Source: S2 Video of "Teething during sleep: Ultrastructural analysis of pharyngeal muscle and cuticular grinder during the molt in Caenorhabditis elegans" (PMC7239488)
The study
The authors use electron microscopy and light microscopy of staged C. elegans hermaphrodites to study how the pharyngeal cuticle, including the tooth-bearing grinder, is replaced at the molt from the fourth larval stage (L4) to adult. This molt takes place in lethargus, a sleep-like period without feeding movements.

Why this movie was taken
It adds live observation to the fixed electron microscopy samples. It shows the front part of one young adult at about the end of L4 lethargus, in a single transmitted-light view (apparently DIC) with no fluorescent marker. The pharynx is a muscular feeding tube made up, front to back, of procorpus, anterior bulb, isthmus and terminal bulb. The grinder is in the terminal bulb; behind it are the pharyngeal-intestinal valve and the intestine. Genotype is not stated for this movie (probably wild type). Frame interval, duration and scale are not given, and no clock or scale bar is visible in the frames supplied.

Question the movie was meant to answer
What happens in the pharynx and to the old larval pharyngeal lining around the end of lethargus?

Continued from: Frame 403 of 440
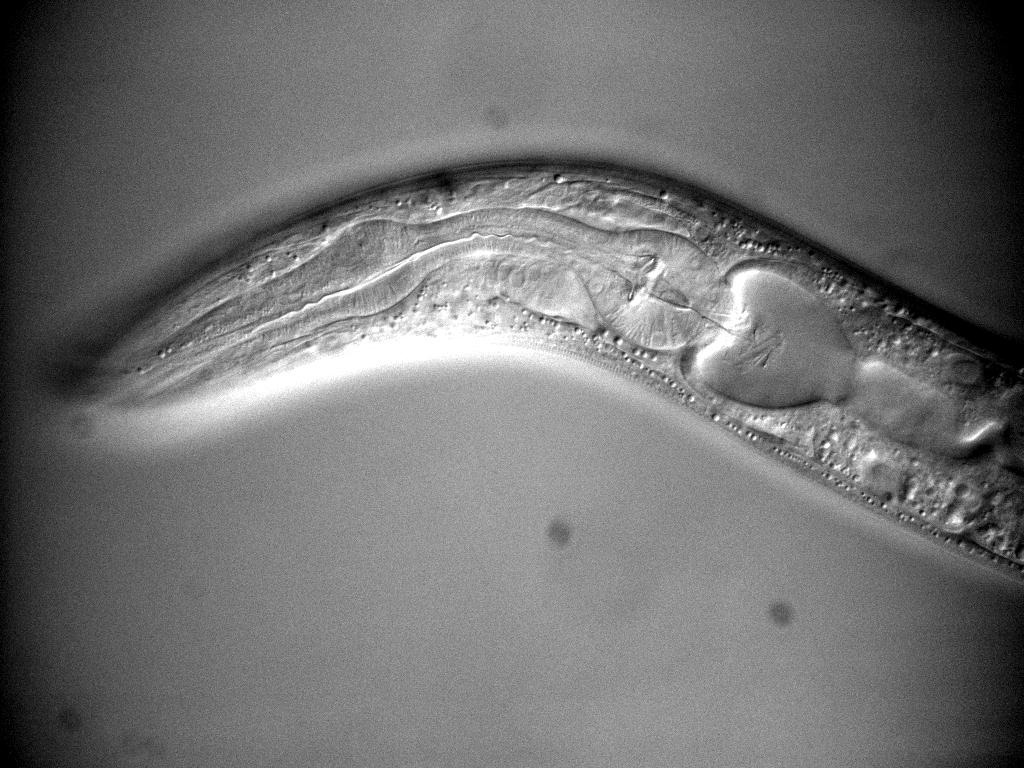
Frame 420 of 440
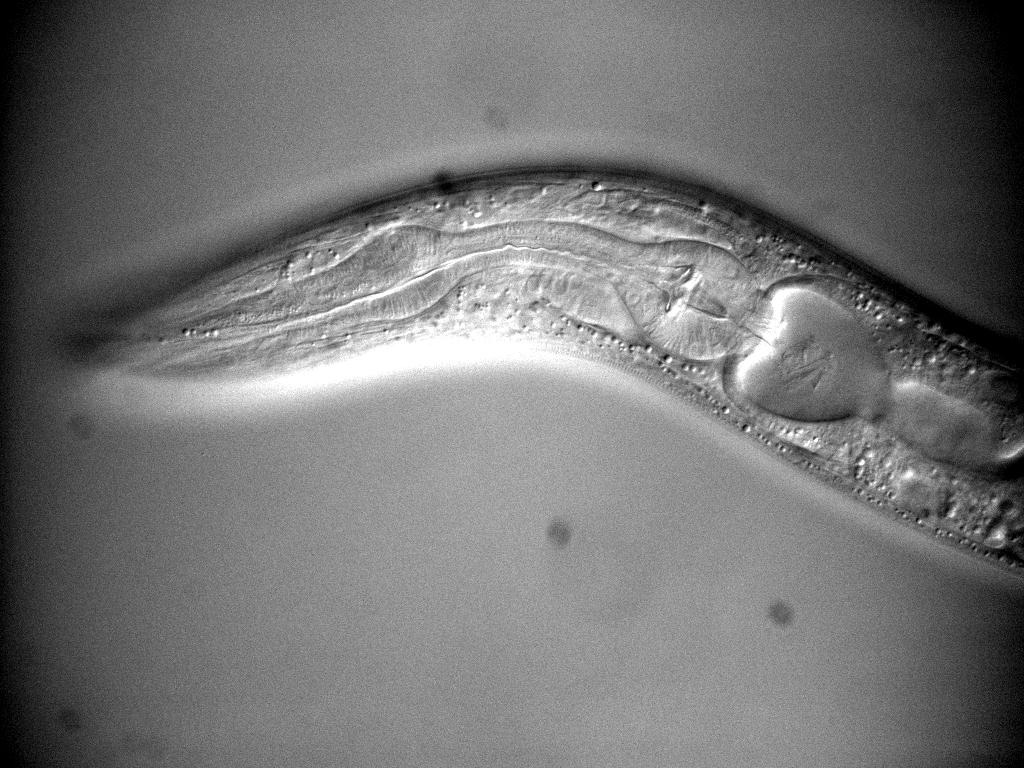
The terminal bulb muscle beats again and the gut chamber stays full. The lumen behind the grinder is a resting gap at frames 403-407, a broad triangle with the plates shifted at 409-411, and closed by 412, when the rear isthmus opens in its turn. This comes about 13 frames after the previous beat, so the usual rhythm has returned after the long gap. The corpus lumen does not open, so bacteria are probably not being drawn in. The isthmus lining again straightens with the beat and crinkles afterward.

The chamber is not visibly enlarged or emptied by this contraction, which supports gut fluid rather than swallowing as its source. The fibres keep their distance from the valve but cross differently from frame to frame, before and after the beat, so bulb contraction alone does not explain their movement.

By frame 420, body-wall muscle has partly straightened the head and the pharynx and gut have slid tailward together, as in backward crawling. That does not argue against a defecation contraction, because in feeding worms backward movement peaks just after the posterior contraction (PMC4657007). The procorpus lining also looks smoother with the bulb relaxed, consistent with posture redistributing its slack.

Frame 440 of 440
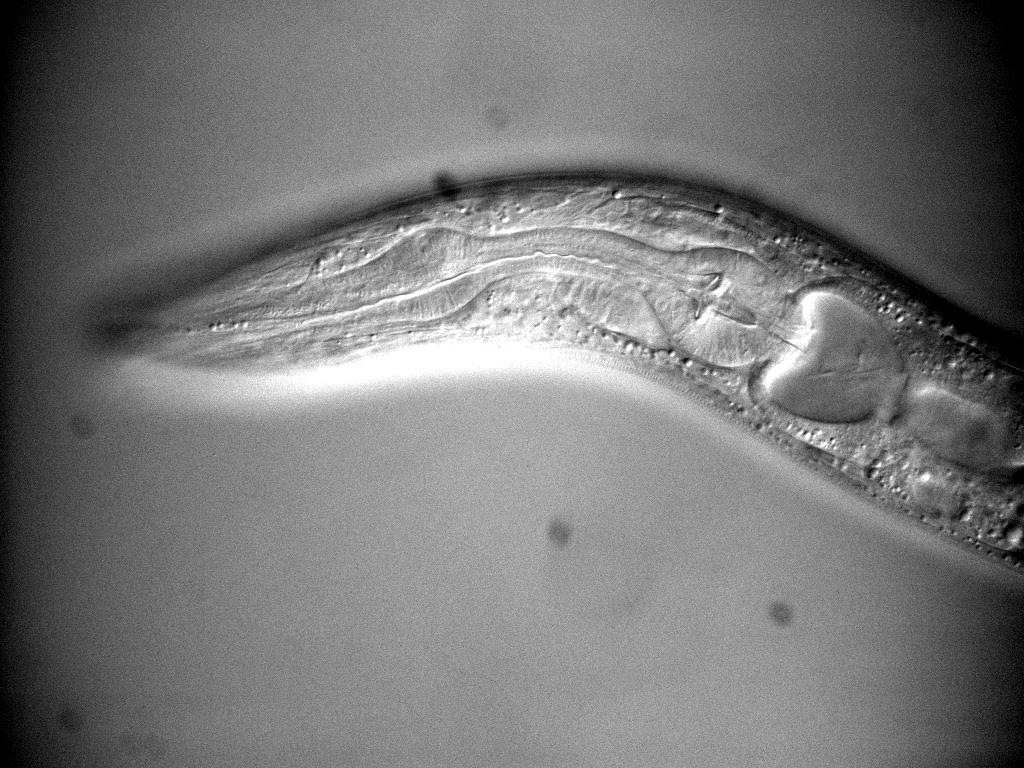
The terminal bulb keeps its slow beat to the end of the movie. Its radial muscle is relaxed at frame 423, holds the lumen behind the grinder open as a broad triangle at 425-427, and has released it by 428, when the rear isthmus opens in the usual backward wave. With beats beginning near 396, 409 and 425, the intervals are 13-16 frames, and no new beat starts before frame 440. The corpus lumen stays narrow, so feeding pumps have not visibly resumed. The isthmus lining again smooths with the beat and crinkles once the bulb relaxes, as expected for slack lining pulled from the bulb.

The worm's backward slide ends by about frame 433. Before that the pharynx moves tailward somewhat farther than the gut, so the stretch between bulb and gut eases by roughly a tenth from its greatest length. The gut chamber shortens slightly but does not empty, so no anterior squeeze of a defecation cycle is seen. Its fibres separate and spread from the valve toward the middle of the chamber. They may be lining shreds drifting in gut fluid, though rod-shaped bacteria cannot be excluded and depth could matter.

The grinder is still in place and no lining is seen leaving. The movie thus shows bulb-driven working of a slack lining, with possible swallowed fragments, but not the shedding itself.

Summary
The pharynx is a tube of radial muscle lined by cuticle. Contraction opens its lumen, and in the terminal bulb it also moves the grinder. Here the terminal bulb beats from start to end of the movie. It opens the lumen behind the grinder for about three frames at a time, usually every 13-16 frames (onsets near 2, 16, 30, 44, 59, and later 284, 298, 315, 329, and 396, 409, 425). Beats around 92 and 105 are uncertain because the focus sweeps away. The longest gap, 22 frames from 374 to 396, spans the filling of the gut. As the bulb relaxes, the rear isthmus opens in a short wave that moves back toward the bulb (frames 5-7, 133-136, 377-379), probably peristalsis. The corpus lumen never visibly opens, so this is not feeding-type pumping.

Small head tilts appear by frames 117-126, and body-wall muscles bend the head strongly from about 213, consistent with arousal. From then on the procorpus lining is crinkled between beats and smooths at bulb contractions (229, 242, 272, 284, 330), as if slack lining were pulled from behind. From frame 378 the gut lumen in view fills from rear to front. The chamber beside the valve swells at 382-392 without a bulb beat, and fine fibres stand out in it. It stays full to frame 440, while the worm's front slides tailward until about frame 430.

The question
The movie answers this partly. Around the end of lethargus, the terminal bulb and rear isthmus work rhythmically while the corpus stays closed. The lining ahead of the bulb behaves as if slack, crinkling at rest and tightening with the beats (frames 282-287, 394-399), which fits loosening before shedding. However, old and new lining cannot be told apart, so a new lining made with spare length is also possible.

Fibres behind the valve (frames 385-440) may be swallowed shreds, but none is seen passing through, and other gut contents such as bacteria are not excluded. No lining is seen leaving the mouth, and no grinder is seen being shed or replaced. The decisive step is not shown.

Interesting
1. The rear pharynx beats, and the isthmus wave follows, without visible corpus opening. In other work, direct muscle stimulation with the nervous system silenced also contracts the bulb but not the corpus in most worms (PMC4791602), so the corpus may still lack its nerve drive here. The wave would need the isthmus neuron M4 if it is ordinary peristalsis (PMC6499512). I am confident of the uncoupling and the sequence, less so of the cause. Calcium imaging in corpus, isthmus and bulb across the molt, with MC or M4 silenced, would test this.

2. Lining slack changes with bulb beats. The bulb may serve as an anchor that tugs a loosened lining backward, and the isthmus wave could help carry loose pieces the same way. I am fairly confident of the coupling, since it repeats over many beats in different postures, but focus and posture also affect waviness. Labelling old and new cuticle separately, and silencing the bulb optogenetically, would show which layer moves and whether tugging speeds shedding.

3. The front gut swells quickly without a bulb beat, and the filling runs from rear to front, so gut fluid was probably pushed forward by body-wall contraction. This could be the first defecation contraction after lethargus, when defecation is suspended; in feeding worms backward movement follows that contraction (PMC4657007). I am confident of the swelling and its direction, but unsure of its trigger and of what the fibres are. Whole-worm imaging with labelled old cuticle and a gut-fluid dye would test both.

